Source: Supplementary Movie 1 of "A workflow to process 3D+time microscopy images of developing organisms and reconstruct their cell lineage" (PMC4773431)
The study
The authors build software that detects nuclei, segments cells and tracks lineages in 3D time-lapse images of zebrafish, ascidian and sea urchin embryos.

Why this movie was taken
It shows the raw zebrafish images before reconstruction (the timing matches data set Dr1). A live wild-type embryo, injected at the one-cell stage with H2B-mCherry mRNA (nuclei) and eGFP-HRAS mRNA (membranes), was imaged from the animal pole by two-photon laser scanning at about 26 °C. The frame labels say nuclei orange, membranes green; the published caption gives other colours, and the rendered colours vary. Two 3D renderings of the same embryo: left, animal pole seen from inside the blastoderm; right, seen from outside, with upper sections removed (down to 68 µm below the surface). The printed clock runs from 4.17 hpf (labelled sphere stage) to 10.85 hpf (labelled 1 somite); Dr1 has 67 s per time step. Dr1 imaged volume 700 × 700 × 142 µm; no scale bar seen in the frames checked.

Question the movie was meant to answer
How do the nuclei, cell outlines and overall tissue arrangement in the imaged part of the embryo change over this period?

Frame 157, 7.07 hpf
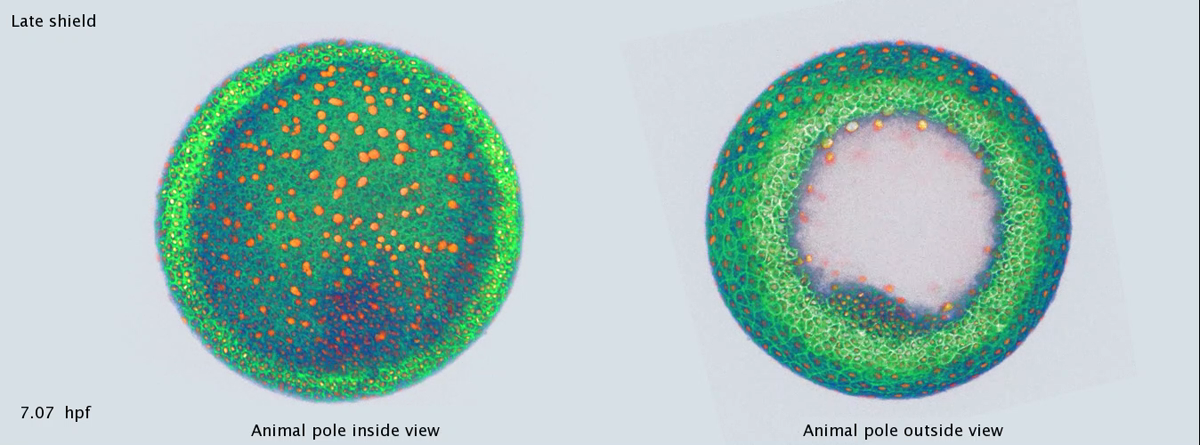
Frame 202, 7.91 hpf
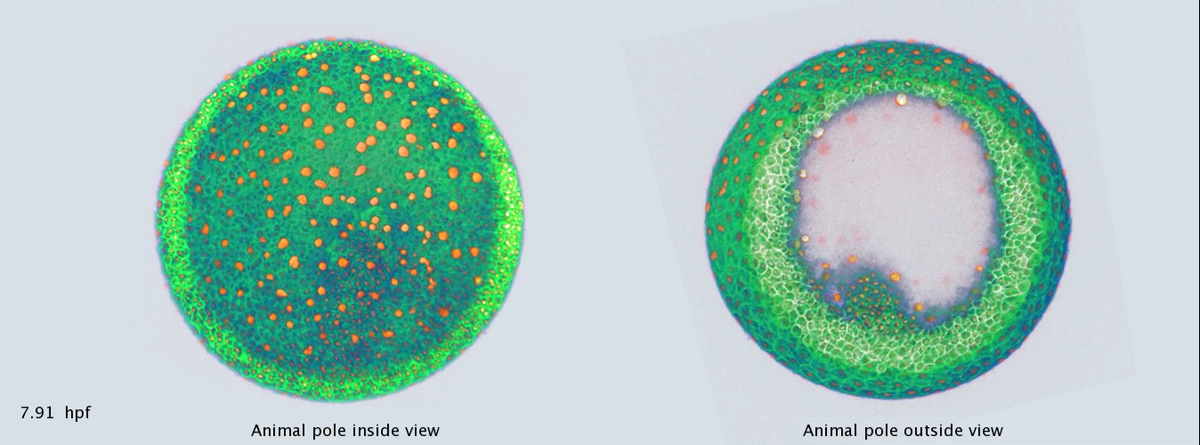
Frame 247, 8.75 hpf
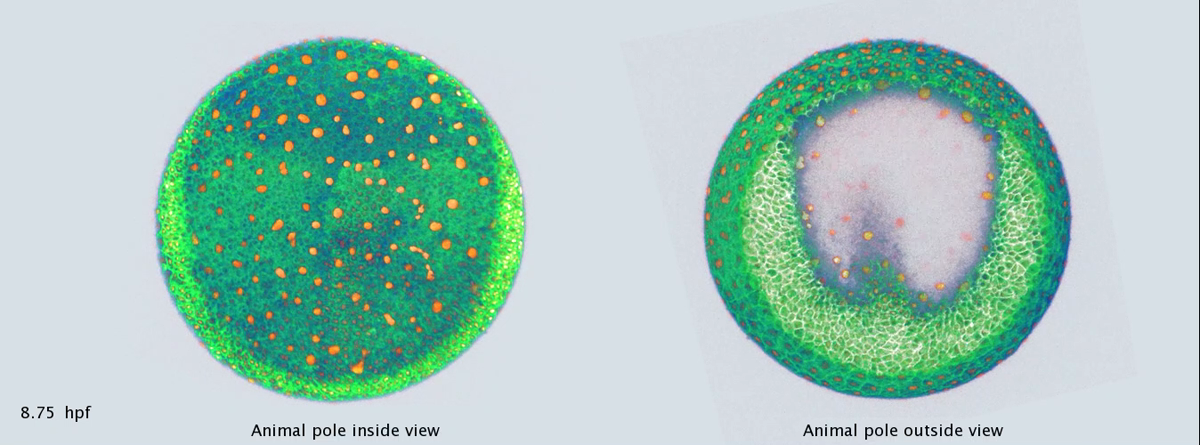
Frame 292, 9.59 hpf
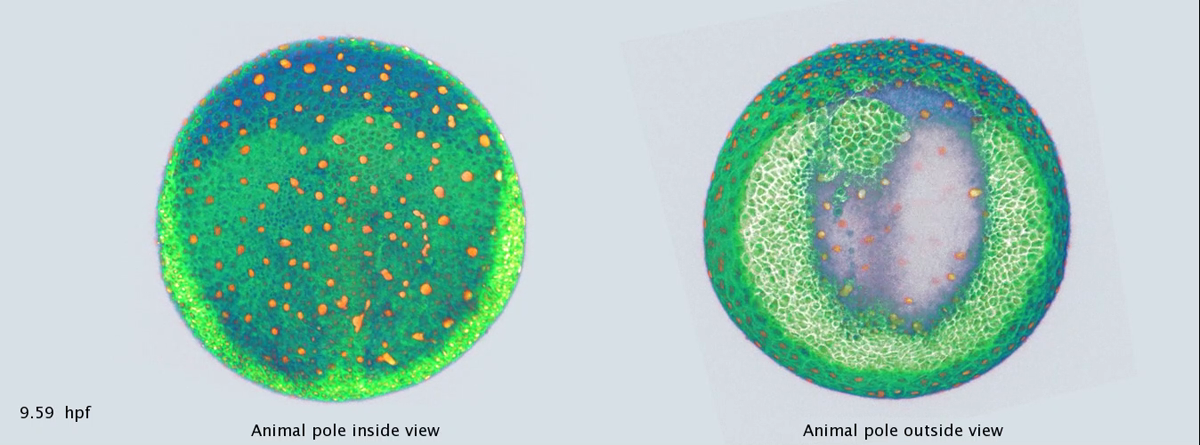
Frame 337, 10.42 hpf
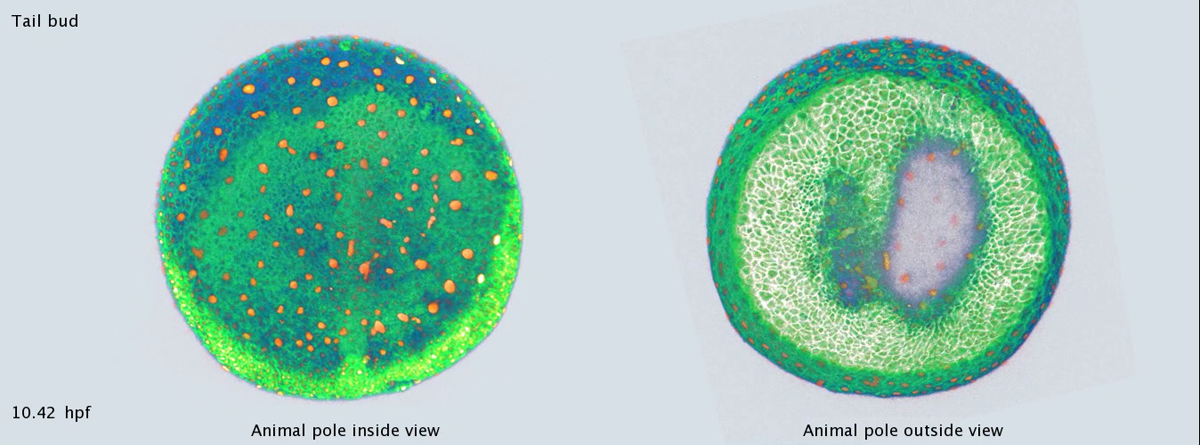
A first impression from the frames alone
One-sided chain of H2B bodies persists for hours and later travels ventrally as a unit. Frames: small H2B bodies line up end to end from about 6.9 hpf, stay nearly in place while the tongue passes, and form an arc that drifts ventrally by 10.4 hpf. No matching chain is obvious on the other flank. Inference: it may mark a shear line between fast yolk flow under the midline and slower flow beside it, a syncytial nucleus that fragmented or strung out, or remains of dying cells. Persistence over hours makes ordinary rapidly cleared debris less likely.

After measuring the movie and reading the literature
A beaded body, probably yolk nuclei, drifts passively
In one zebrafish embryo, one string of small DNA-labelled lobes at the yolk surface lasted about four hours and moved much like the ordinary yolk nuclei around it, so it is probably one or two misshapen yolk nuclei carried by the general flow, although what made it was not seen.

Identity and origin could not be tested: the movie has no syncytial marker, depth data, death reporter or view of this surface before about 6.3 hpf. What follows is one chain in one embryo.

Under the blastoderm of a zebrafish embryo lies the yolk syncytial layer, a shared cytoplasm with many nuclei. In the inside view these are the large round orange bodies. On one flank of the advancing mesendoderm tongue there is also a narrow string of small lobes. The reader asked whether it marks a shear line, a fragmented nucleus or dead cells.

The string is real. By eye it is a thin line by frames 118-126, about half an hour earlier than reported, and I tracked it over frames 150-355. At my threshold it is mostly two linked bodies, then about four after frame 250; blur may account for some links. Its area is that of one large or two to three ordinary yolk nuclei.

Its stillness and later ventral drift are not special. Against 10-14 surrounding nuclei its mean velocity agrees within 0.14 px per frame in 8 of 9 intervals, and differs by 0.24 in the other. It is mainly a passenger, though not a rigid one: its length rises from 33 to 55 px and then falls.

Shear exists here, 0.006-0.016 per frame, but explains the length only in part. Predicted length fits within 3 px in 5 of 9 intervals and misses by 4-8 px in 4. From frame 200 to 340 the total is close, 20 px predicted and 18 seen; from 160 to 340 it is not, 30 against 14. The one mirror flank has similar shear without a chain, which argues against shear as a sufficient cause. It does not exclude it, because shear was not measured when the chain arose and nuclei beside it already moved unequally at frames 150-170.

Other misshapen nuclei share the surface, including a two-lobed one on the opposite flank and spindle or Y-shaped ones near the midline; Fig 3a shows lumpy bodies too. So the likeliest reading is a lobed syncytial nucleus or poorly separated sisters (about 65%). One-sidedness rests on inspection by eye, since my detector missed the known chain in 13 of 14 frames.

The paper's text and the figures opened do not discuss it; Fig 5 and supplementary figure images were not viewed. No other opened movie tests it. The nearest opened paper, PMC7058935, concerns yolk nuclear distribution. Classic yolk-nucleus work was not in reach, so novelty should be taken as low: probably an ordinary thing, well shown.

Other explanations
1. Shear makes or aligns the chain: about 15%. For: shear at the chain is 0.006-0.016 per frame over frames 160-340, and at 150-170 inner nuclei already moved -0.86 against -0.29 px/frame for the outer side, though only one outer nucleus was tracked. Shear before frame 150 was not measured, so I cannot say the chain came first. Against: the one mirror flank measured (1 of 1) has similar shear over frames 200-340 (-0.0085 to -0.0124) and no chain; that does not test the time of origin. 2. Remains of dying cells: about 10%. For: small irregular lobes. Against: about 4 h persistence without scattering, motion like yolk nuclei. No death marker. 3. Separate yolk nuclei in a row, or aligned in projection: about 7%. Against: links and persistence; depth unknown and blur could fake links. 4. A row of separate cells: about 2%. Membranes round the beads were not tested. 5. Rendering, repeated-frame or drift artefact: about 1%. Against: neighbours in the same frames are round and have their own motions.

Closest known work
PMC7058935 (passages opened) is the nearest opened paper: uneven yolk syncytial nuclei after Fak1a loss. Same nuclei, but it concerns distribution in morphants; the passages read do not describe a lobed chain or its motion. What is left as new is only this single long example and its tracked path. Abstracts only: PMC3102083 (intercellular bridges in epiblast; membrane links between cells, not H2B bodies), PMC12912265 and PMC2873407 (yolk cell mechanics; yolk-layer gene expression). From memory, not opened and not found by the searches: work showing yolk syncytial nuclei moving in parallel with convergence and extension (D'Amico and Cooper; Carvalho and colleagues), and large lobed yolk nuclei in teleosts. These leads would make shape and motion ordinary.

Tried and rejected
First tracking mask swallowed a neighbouring round nucleus; redone. Automatic chain search found the known chain in 1 of 14 frames; its negative is discarded. Search for the origin before frame 112 failed because the yolk surface is hidden or dim. My earlier statement that the chain preceded strong shear is withdrawn: shear before frame 150 was not measured and a check hints at it by 150-170. An earlier figure for the largest velocity mismatch (0.16) is corrected to 0.24.

